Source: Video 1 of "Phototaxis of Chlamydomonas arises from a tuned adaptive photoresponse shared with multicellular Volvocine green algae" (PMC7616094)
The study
The authors hold single wild-type Chlamydomonas reinhardtii cells (strain CC125) on a micropipette, film their two flagella at high speed while changing the light on the eyespot, and relate the beating to how freely swimming cells steer by light.

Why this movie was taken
It shows one held cell in the dark and during a step up from zero stimulus light. Stimulus light is blue (470 nm, from an optical fibre); imaging uses red light (638 nm). In the paper's matching figure the light comes from the left. Coloured curves are traced flagella: in the paper's figures red is the cis flagellum (nearer the eyespot) and blue the trans flagellum. The square at the left edge, dark grey in the first frame and blue in the last, probably marks stimulus off or on, but this is not stated. Single panel; recordings were made at 2,000 frames per second, but no clock is printed and the movie's frame interval is not given. Scale bar 5 µm.

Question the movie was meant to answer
Does the beating of each flagellum change when the light is stepped up, and if so, how?

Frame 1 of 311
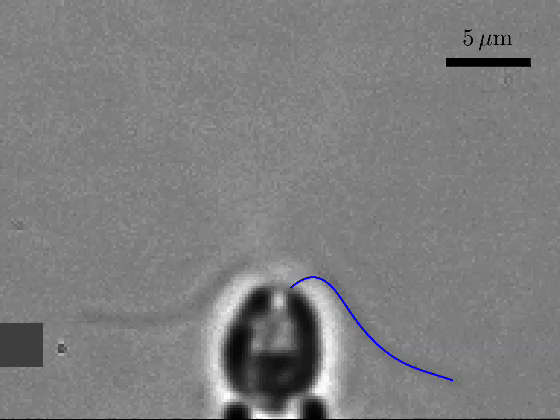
The system is one Chlamydomonas cell, held by its posterior end on a micropipette so that its two flagella beat without moving or turning the body. Both flagella arise at the anterior pole. Dynein motors slide their axonemal microtubules to drive a breaststroke: an extended power stroke sweeps from front to back, then a curled recovery stroke returns close to the body.

In this species, channelrhodopsins over the lateral eyespot detect blue light and trigger calcium-carrying currents that reach the flagella. The cis and trans axonemes differ in their calcium sensitivity, so a shared signal could change their strokes unequally and steer a free cell. Stepping up the light tests this with the eyespot orientation fixed, while red imaging light should barely excite the photoreceptor.

The cell is probably still in the dark, since the presumed stimulus marker is dark grey. Both flagella reach out sideways, as expected during a power stroke, though one frame cannot show their direction of motion. The trans flagellum is traced; the untraced cis flagellum, faint on the light-source side, is held more level, while the trans tip lies farther toward the posterior. That difference could be a small phase lag or a difference in waveform, so several dark cycles are needed as a baseline. The eyespot itself is not identifiable here.

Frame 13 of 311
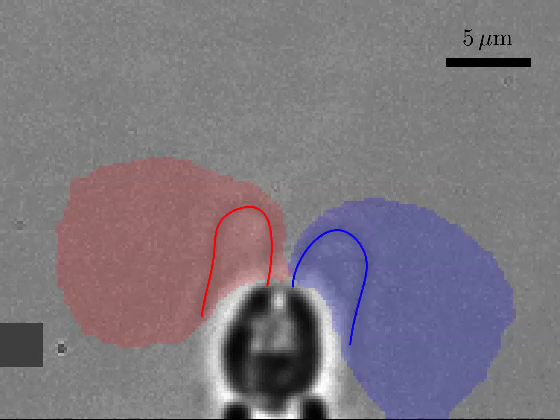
Still apparently in the dark, both flagella finish the power stroke and enter the recovery stroke nearly together. The tips first slip a little farther toward the posterior. Each flagellum then builds a strong bend near its base and draws its distal part in beside the body, ending as a hairpin. Dynein activity switching between sides of the axoneme probably starts this bend, which then travels toward the tip. Folding close to the body reduces backward drag, so a free cell would keep most of its forward gain.

The shaded regions probably show the area each flagellum sweeps in a beat, though this is not stated. The cis region extends farther anteriorly and the trans region farther posteriorly, while the cis hairpin also stands taller. That favours a waveform difference already present before stimulation over a phase lag alone. Any light effect must therefore be judged against each flagellum's own dark baseline, which needs more beats.

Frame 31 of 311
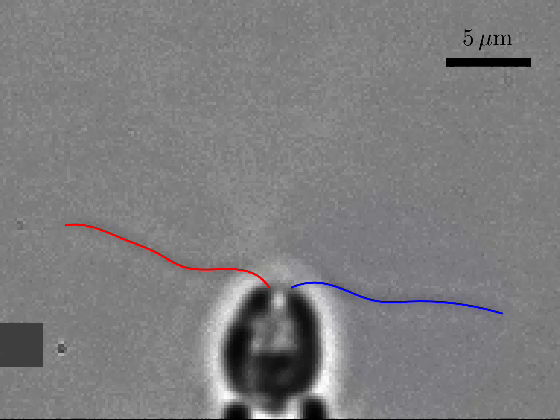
Still apparently in the dark, both flagella leave the recovery stroke and begin the next power stroke. Each hairpin bend travels outward and shrinks to a small hook near the tip, while the straightening proximal part swings away from the body. The extended flagella then sweep backward, a high-drag motion that would pull a free cell forward. Near each base a new forward-bulging bend is already forming, probably because dynein activity has switched there for the next recovery while the distal part is still driving.

The cis flagellum loses its tip hook slightly before the trans, yet stays farther anterior. A trans flagellum simply running ahead cannot explain both, so this strengthens the case for a waveform difference in the dark.

The beat is not yet complete. Both flagella again reach sideways, but each tip still lies about 4–5 µm anterior to its starting position, so one beat takes clearly more than 30 frames (slower than about 65 Hz if every recorded frame is shown). Both bends travel just inside the front margins of the fading shaded areas, which therefore probably outline the beat in progress.

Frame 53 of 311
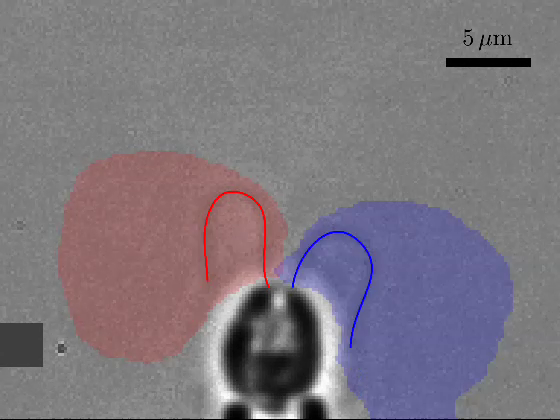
Still apparently in the dark, both flagella finish this power stroke and repeat the recovery fold. The forward bulge seen near each base grows into a strong principal bend, and the distal part is drawn inward and then forward beside the body. Proximal dyneins have probably already switched sides while the distal part is still being carried backward. This bend reappears without stimulation, as expected if the axoneme's own oscillator sets the rhythm.

The cis flagellum is slightly ahead: its bend tightens first, and its shaded sweep appears a few frames before the trans one. It again folds into a taller hairpin, while the trans tip travels much farther posteriorly before turning back. The dark asymmetry therefore seems to combine a small cis lead with a real waveform difference.

The fold recurs after 39–40 frames, or about 50 Hz if every recorded frame is shown. That matches the frequency reported for the synchronous breaststroke of this species (PMC11098555).

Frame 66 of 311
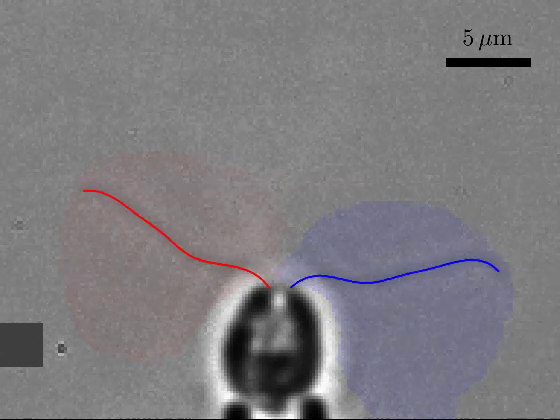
Still apparently in the dark, with the presumed stimulus marker unchanged, both flagella unroll from the recovery fold and enter another power stroke. The principal bend travels from about mid-length to the tip in roughly a third of a beat, leaving a nearly straight shaft behind it. This gradual unrolling probably keeps drag low until the flagellum is extended and can push water backward. As the old bend reaches the tip, a new forward bulge appears at each base, so successive bends overlap along the axoneme.

The cis flagellum again flattens its tip hook first, yet its shaft points obliquely forward while the trans shaft lies nearly sideways. This repeats the dark asymmetry seen one beat earlier: the cis flagellum leads slightly in bend propagation but holds a more anterior mean orientation. The two axonemes may differ in their average bend near the base, although a slight tilt or rotation of the held cell could contribute.

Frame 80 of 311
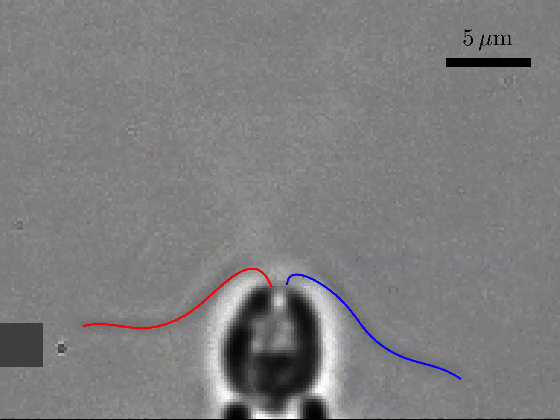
Still apparently in the dark, with the presumed stimulus marker unchanged, both flagella carry through the power stroke, which would pull a free cell forward. The tips sweep roughly 7–8 µm backward, about 1 mm/s if every recorded frame is shown. Inertia is negligible at this scale, so thrust comes from drag on the moving shafts; here the pipette bears it, and the cell pumps water toward its posterior instead of swimming.

The last tip hook disappears early, while the forward bulge at each base steepens from a shallow arch into the next principal bend. By the end both tips are also being drawn inward, and the trans tip's backward motion slows, so the stroke is giving way to recovery from the base outward. Proximal dyneins have probably already switched.

The trans flagellum still reaches farther posteriorly, while the cis distal half lies nearly sideways. The dark asymmetry thus persists into another beat, with no sign of a light response.

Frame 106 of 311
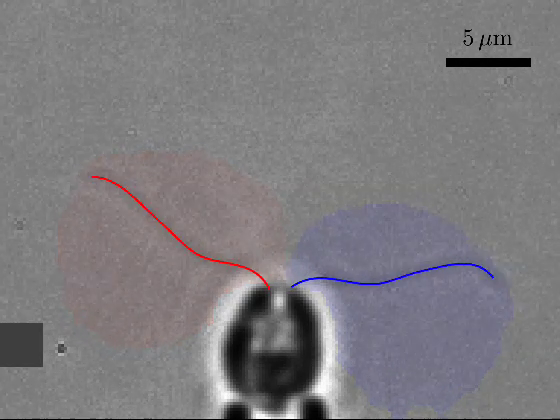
Apparently still in the dark, with the presumed stimulus marker unchanged, the cell completes another full recovery stroke and starts a new power stroke with nearly the same shapes as before. The poses again match those about 40 frames earlier (about 50 Hz if every recorded frame is shown), so the axonemal oscillators are keeping a steady rhythm.

The cis flagellum again leads by a few frames: it is already arched while the trans distal half still trails along the body, and it loses its tip hook first. The lead has not visibly accumulated, so the two flagella remain phase-locked, probably through the basal fibres that couple them in this species.

The swept areas look similar in size, but the cis one reaches about 3 µm farther anteriorly. The trans one reaches at least 3 µm farther posteriorly, where its tip leaves the view. The dark asymmetry is therefore mainly one of stroke direction. The body's upright axis argues against simple in-plane tilt, though rotation about that axis could contribute.

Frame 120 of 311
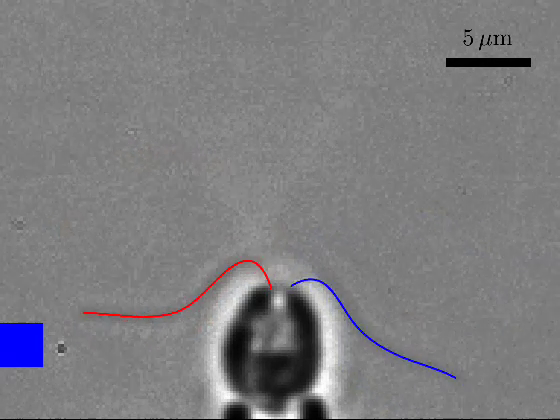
The cell has probably just received its light step, since the presumed stimulus marker switches on between frames 108 and 111, early in a power stroke. Neither flagellum visibly reacts: both keep sweeping backward without a pause, jerk or reversal. From before the switch to about ten frames after it, the cis tip travels roughly 8 µm and the trans tip about 6 µm, close to the equivalent stroke one beat earlier in the dark.

The forward bulge at each base again steepens into the next principal bend, higher on the cis side, while the trans shaft points farther posteriorly. The dark asymmetry therefore persists and cannot be credited to light.

If every recorded frame is shown, only about 5 ms of light has passed. In other work, channelrhodopsin currents start within about a millisecond, but flagellar changes take tens of milliseconds. Photocurrents may thus already be flowing, unseen here, before calcium signalling alters the axonemes. The coming beats are the real test.

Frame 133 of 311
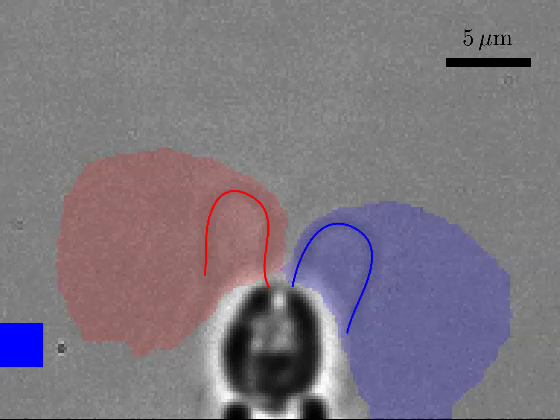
The cell makes its first recovery stroke since the presumed light onset, and no light response is yet evident. Each basal arch rises into the principal bend while both tips are pulled inward by about 7 µm. The distal parts then turn forward beside the body, slowly enough to keep return drag low.

The cis flagellum still turns first: its tip is already moving inward while the trans tip is still slipping backward. The cis hairpin also stands about 2 µm taller. Folding again about 80 frames after the dark fold near frame 53 fits two beats of about 40 frames, so the rhythm has not clearly shifted.

The shaded areas probably outline the beat now under way, the first made entirely in light. They keep their dark size and offset, with the cis front margin about 3 µm farther anterior and the trans area running farther posteriorly, past the edge of view. If every recorded frame is shown, about 12 ms of light has passed, possibly too little for calcium to alter the axonemes.

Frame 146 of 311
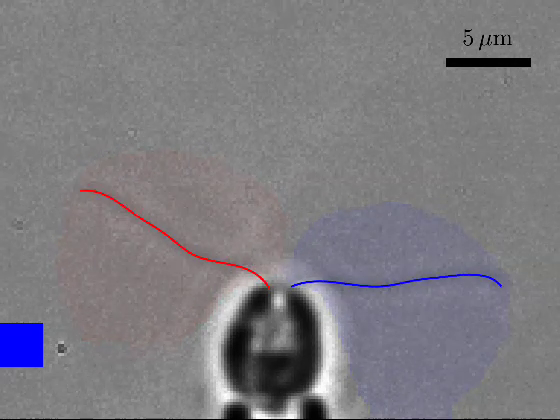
The cell unrolls from its first recovery fold after the presumed light onset and starts another power stroke, still without a clear light response. Each principal bend reaches the tip within about 13 frames. The shafts swing down from the anterior pole and a new basal arch forms, so bend initiation and propagation continue uninterrupted on both sides.

The cis flagellum again flattens its tip hook first and ends with its tip nearly 6 µm anterior to its base, while the trans tip lies about level with its own. This matches the dark lead and stroke offset.

This unrolling is the first test of forward reach well after the step. The cis bend crests about 7.3 µm anterior to its base and the trans bend about 4.4 µm, within the dark range (cis 6.8–7.3 µm, trans 4.2–4.6 µm). Neither flagellum has gained or lost forward reach. If every recorded frame is shown, light has lasted about 18 ms, so calcium-dependent changes in the axonemes may still be building.

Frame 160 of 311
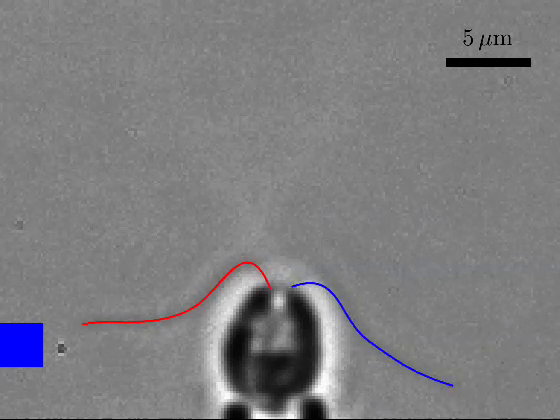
About one beat into the presumed light step, the cell drives its second power stroke in the light, still without a clear change on either side. Measured 40 frames (about one beat) after the stroke that spanned the onset, the cis tip again moves about 8 µm backward and the trans tip about 6 µm. Stroke length and rhythm therefore seem preserved, with no pause or reversal.

Each basal arch steepens while the distal shaft still pushes backward, so proximal dyneins are probably already starting the next recovery. The cis arch rises about 1.5 µm in front of its base, whereas the trans arch barely rises and bends its shaft toward the posterior. The trans tip already slows and draws inward while the cis tip keeps its pace, much as in the dark.

If every recorded frame is shown, light has lasted about 25 ms. Calcium could be reaching the axonemes, but any effect is too small or too slow to see yet. This backward sweep does not test forward reach; the next unrolling will.

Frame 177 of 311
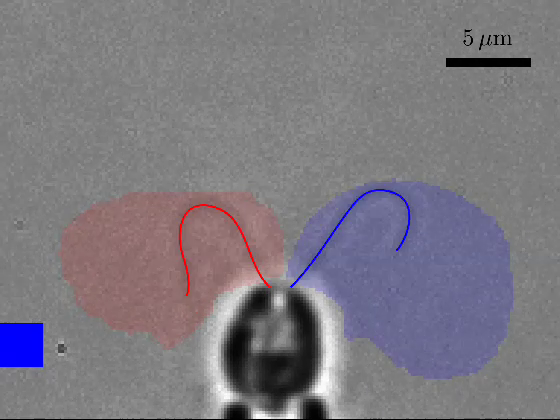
The cell now appears to be responding to light: its two flagella change in opposite directions during the second recovery stroke after the step. The cis flagellum still begins folding first, but the trans bend rises and unrolls faster. Their hairpins reach equal height, then the trans one stands about 1 µm taller, with its bend closer to the tip. In the dark, cis was both taller and ahead.

The shaded areas exclude the trans tip's rearward excursion just seen but begin where each tip is when they appear, so they preview the coming beat. They put the trans front margin about 0.8 µm beyond the cis one, reversing the dark offset of about 3 µm. The cis area shrinks by about a quarter while the trans area keeps its size.

If every recorded frame is shown, this emerges about 30 ms into light, slow enough for photocurrents to raise flagellar calcium. In other work the two flagella respond in opposite ways to raised calcium (PMC3973360), reportedly in favour of trans; that probably explains this shift. A stronger trans stroke would tend to turn a free cell toward its cis side. Later beats must show persistence.

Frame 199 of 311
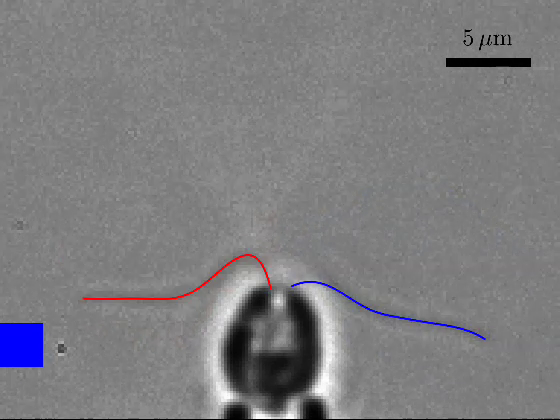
The light response carries through into the power stroke: the cis flagellum starts its backward sweep from less far forward, while the trans flagellum opens farther forward than before. As the cis tip hook disappears, its tip lies just under 4 µm anterior to its base, against nearly 6 µm at the matching point one beat earlier. The trans tip, about level with its base then, now starts its sweep over 3 µm anterior.

The trans flagellum also loses its tip hook a few frames before the cis, reversing the dark order. At the bases the order has not reversed: the next arch is already about 2 µm high on cis and barely raised on trans, as cis also led there in the dark. A simple phase shift would carry base and tip together, so bend propagation and stroke shape have probably changed separately in each axoneme.

Both tips then sweep backward at similar speeds, so the difference lies mainly in stroke extent. If every recorded frame is shown, light has lasted about 45 ms, consistent with calcium acting oppositely on the two axonemes, though calcium is not measured here.

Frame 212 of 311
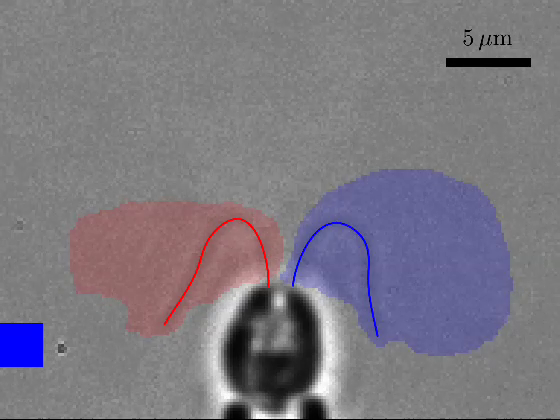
The light response is deepening as the cell enters its third recovery stroke since the step, with the trans flagellum now catching up during folding. The cis tip still turns inward first, but the trans principal bend then rises about 3.5 µm against 2 µm for cis, and the trans tip is already swinging forward while the cis tip stalls. The hairpins reach nearly equal height, whereas cis stood almost 2 µm taller at the matching fold two beats earlier.

The trans power stroke also ends sooner: its tip turns back less than 5 µm posterior to its base, whereas in the dark it passed 6.8 µm and left the view. The shading, as a preview of the coming beat, puts the trans front margin about 2 µm beyond cis, up from 0.8 µm one beat ago. The trans area stays near its dark size, while the traced cis area is down by about 40%. Trans is therefore shifting its stroke forward rather than enlarging it, and cis is shrinking.

If every recorded frame is shown, light has lasted about 50 ms. Growth over successive beats suggests axonemal regulation is still building, probably through calcium, rather than a one-beat disturbance. The next unrolling should confirm the predicted reach.

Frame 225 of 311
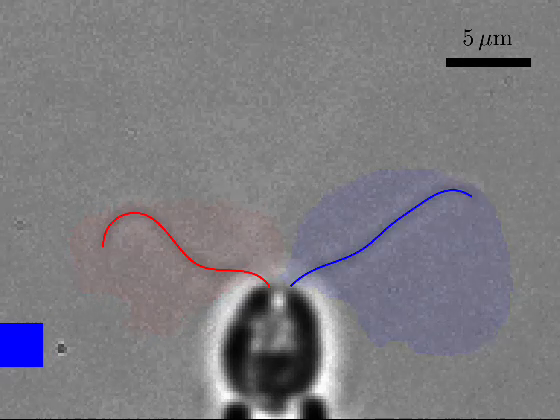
The predicted light response appears in this unrolling: the trans flagellum reaches farther forward than the cis and now clearly leads. Their bends crest about 6.4 and 4.5 µm anterior to their bases, close to the forecast 2 µm gap. Because this compares maximum reach, a timing shift alone cannot explain it. Both bends also follow the front of the shaded areas, supporting the idea that shading previews the beat.

The trans tip swings out nearly 10 µm and its hook almost vanishes, while the cis tip moves about 6 µm and stays curled. Yet the cis base is already arching while its old bend is still travelling outward. Light may therefore have slowed cis bend propagation more than bend initiation, with dynein regulation by calcium a plausible cause.

If every recorded frame is shown, light has lasted about 57 ms. A lasting trans bias would tend to turn a free cell toward its cis side, the light side in the matching figure.

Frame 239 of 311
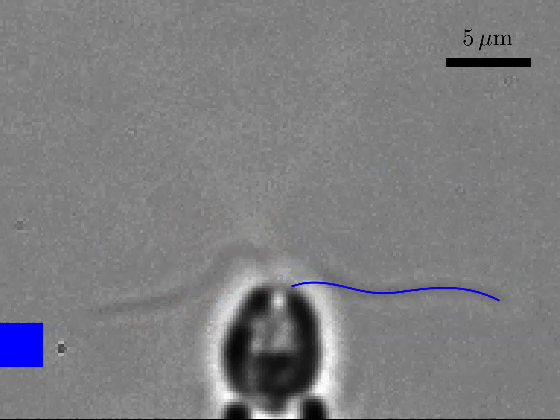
The light response still holds in this power stroke, but cis is the shorter stroke rather than the slower one. The trans flagellum starts from farther forward, and its tip sweeps about 6 µm backward while slowing. The cis tip first swings slightly forward as its hook unrolls, then drives about 5 µm backward. Over the second half cis is the faster tip, and it ends about 1.5 µm behind its base, against just under 1 µm for trans. Cis dyneins are therefore still able to drive a fast sweep. The trans tip now lies more than 4 µm anterior to where it was at the matching point of the last dark stroke, so its whole stroke has shifted forward.

The cis base is already forming the next principal bend, an arch about 2 µm high, while trans barely rises. Cis led at the base in the dark too, so the arch alone is not a light effect. What light has changed is the tip: as one beat earlier, the old cis bend arrives later than the trans one. That fits separate effects on bend size and timing, probably through calcium, better than a uniform cis slowdown or a simple phase shift. If every recorded frame is shown, light has lasted about 65 ms.

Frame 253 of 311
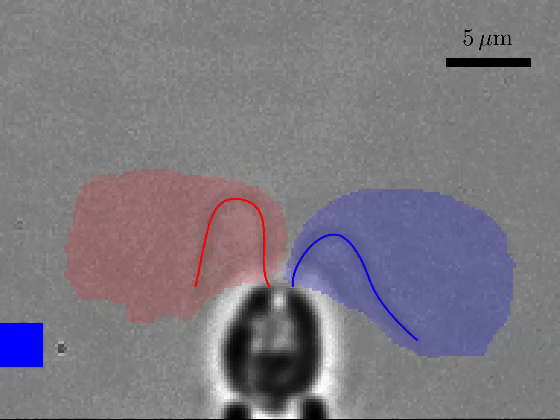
The light response changes form in this recovery fold: cis regains its lead and its taller hairpin, partly because trans now folds late. Cis arches first, draws its tip about 6 µm inward and begins swinging it forward while the trans tip still slips backward. The cis hairpin stands about 2 µm taller. The cis arch reaches 3 µm about 10 frames before trans, against about 6 frames in the dark.

The trans flagellum is moving further from its dark stroke at the rear: its tip stops only about 3.3 µm posterior to its base, against nearly 5 µm one beat earlier and more than 6.8 µm in the dark. Forward reach points the other way. The shading, if it previews the coming beat, puts cis about 1 µm farther anteriorly, whereas trans was forecast 2 µm beyond cis last beat. The dark offset was about 3 µm, so any return is partial.

If every recorded frame is shown, light has lasted about 70 ms and remains on. Recovering reach could be adaptation, possibly as photocurrents decline and calcium is cleared, but the late, forward-shifted trans fold shows that the response is not simply fading. The next unrolling must show how much reach returns.

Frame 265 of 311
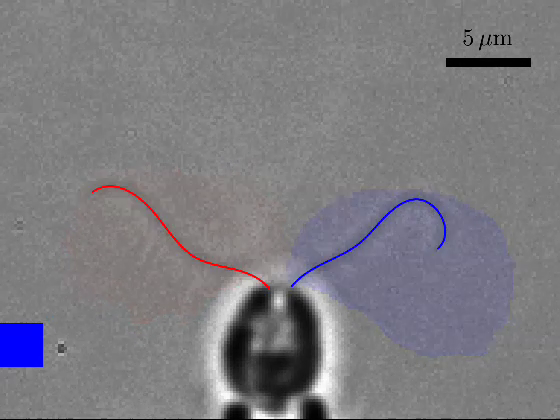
The unrolling confirms that forward reach is partly restored: the cis flagellum again reaches farther forward and leads, as in the dark. Its bend crests about 6.2 µm anterior to its base against 5.1 µm for trans, close to the forecast 1 µm gap. One beat earlier the values were 4.5 and 6.4 µm, and in the dark about 7.2 and 4.4 µm, so each flagellum has regained roughly 60% of its change. A change in timing alone would not alter these maximum reaches.

The cis tip is nearly unhooked and its next basal arch is well formed, while the trans flagellum still carries a broad hook and has only begun to arch. Cis leads largely because trans folded late. The cis bend itself still needs about 17 frames to go from a 3 µm arch to three-quarters of the way along, against 11–12 in the dark, so its propagation has not recovered with its reach. Reach and bend timing may therefore be regulated separately.

If every recorded frame is shown, light has lasted about 78 ms and remains on. A partial return under constant light fits adaptation, but one beat cannot exclude natural fluctuation.

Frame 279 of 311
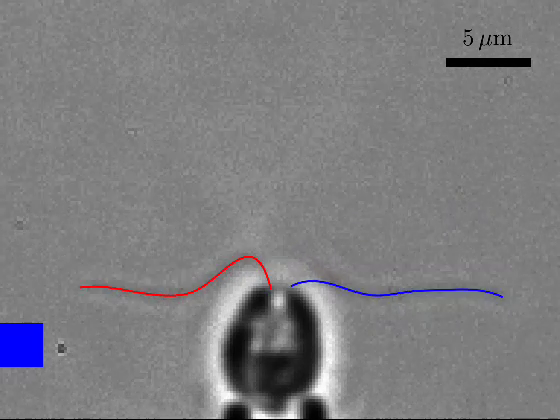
The cell carries its partly recovered stroke into another power stroke, with trans still the more altered flagellum. The cis flagellum again loses its tip hook a few frames before trans and starts its backward sweep about 5.6 µm anterior to its base, a little short of the 6–7 µm reached in the dark. The trans tip, which in the dark rose only about 1 µm anterior to its base, now turns backward from over 3 µm. Once both are unhooked they sweep at similar speeds, ending with cis level with its base and trans only about 0.6 µm behind. At the matching point of the last dark stroke the cis tip was about 1 µm behind its base and the trans tip about 5 µm, so the forward shift of the trans stroke persists.

One falling calcium signal could release the two axonemes at different rates, but that is a guess.

The cis basal arch is again almost 2 µm high and the trans arch slight, the same base order as in the dark. If every recorded frame is shown, light has lasted about 85 ms.

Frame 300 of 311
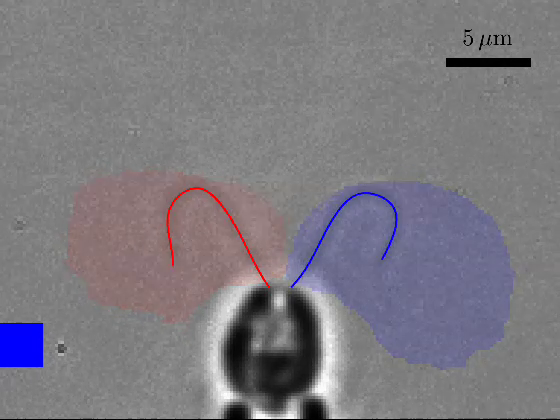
The cell's recovery toward its dark beat stays incomplete, most clearly in the trans flagellum. Cis again folds first: its principal bend rises about 3.2 µm while the trans bend is only 1.5 µm high and the trans tip is still slipping backward. That tip turns back about 3.5 µm posterior to its base, only about half its dark excursion. Trans then catches up, narrowing the height gap to 0.3 µm, and the two end nearly as mirror images. At the matching fold one beat earlier, cis stood about 1 µm taller.

If shading previews the coming beat, cis will reach about 6.8 µm forward and trans 6.1 µm, a gap smaller than last beat's 1 µm and far from the dark 3 µm. The trans sweep also looks larger than the cis one, which remains about a quarter below its dark size. A single signal fading in step on both sides would not produce this; the two axonemes may adapt at different rates, or the beats may fluctuate.

Folds remain about 40 frames apart, so light has mainly altered stroke shape, not rhythm. If every recorded frame is shown, light has lasted about 95 ms, too short to show whether trans settles.

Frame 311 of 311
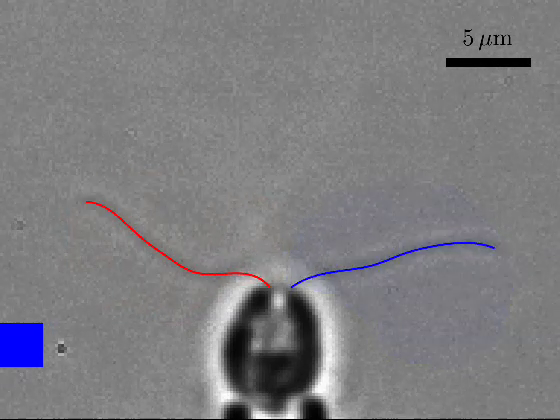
The cell ends the movie still in the light with its trans stroke altered and its cis stroke only partly restored. In this unrolling the bends crest about 6.1 µm (cis) and 5.6 µm (trans) anterior to their bases, close to the gap the shading forecast and far from the 3 µm dark offset; cis is still about 1 µm short of its dark reach. Cis again loses its hook slightly first and arches more at its base. Its tip starts backward from about 5.7 µm anterior and trans from about 3.6 µm, much as one beat earlier. The cis bend still needs about half as long again to travel outward as in the dark.

Stepping up the light thus changed both flagella, in opposite directions: cis lost forward reach and trans gained it, most strongly in the third lit beat, while the rhythm held. The trans stroke moved forward as a whole, because its rear limit also drew in. Opposite calcium sensitivities of the two axonemes remain the likeliest cause.

If every recorded frame is shown, light has lasted about 100 ms. Free cells rotate at about 2 Hz in other work (PMC7616084), so a response this fast could steer them. One cell and five lit beats cannot separate incomplete adaptation from fluctuation.

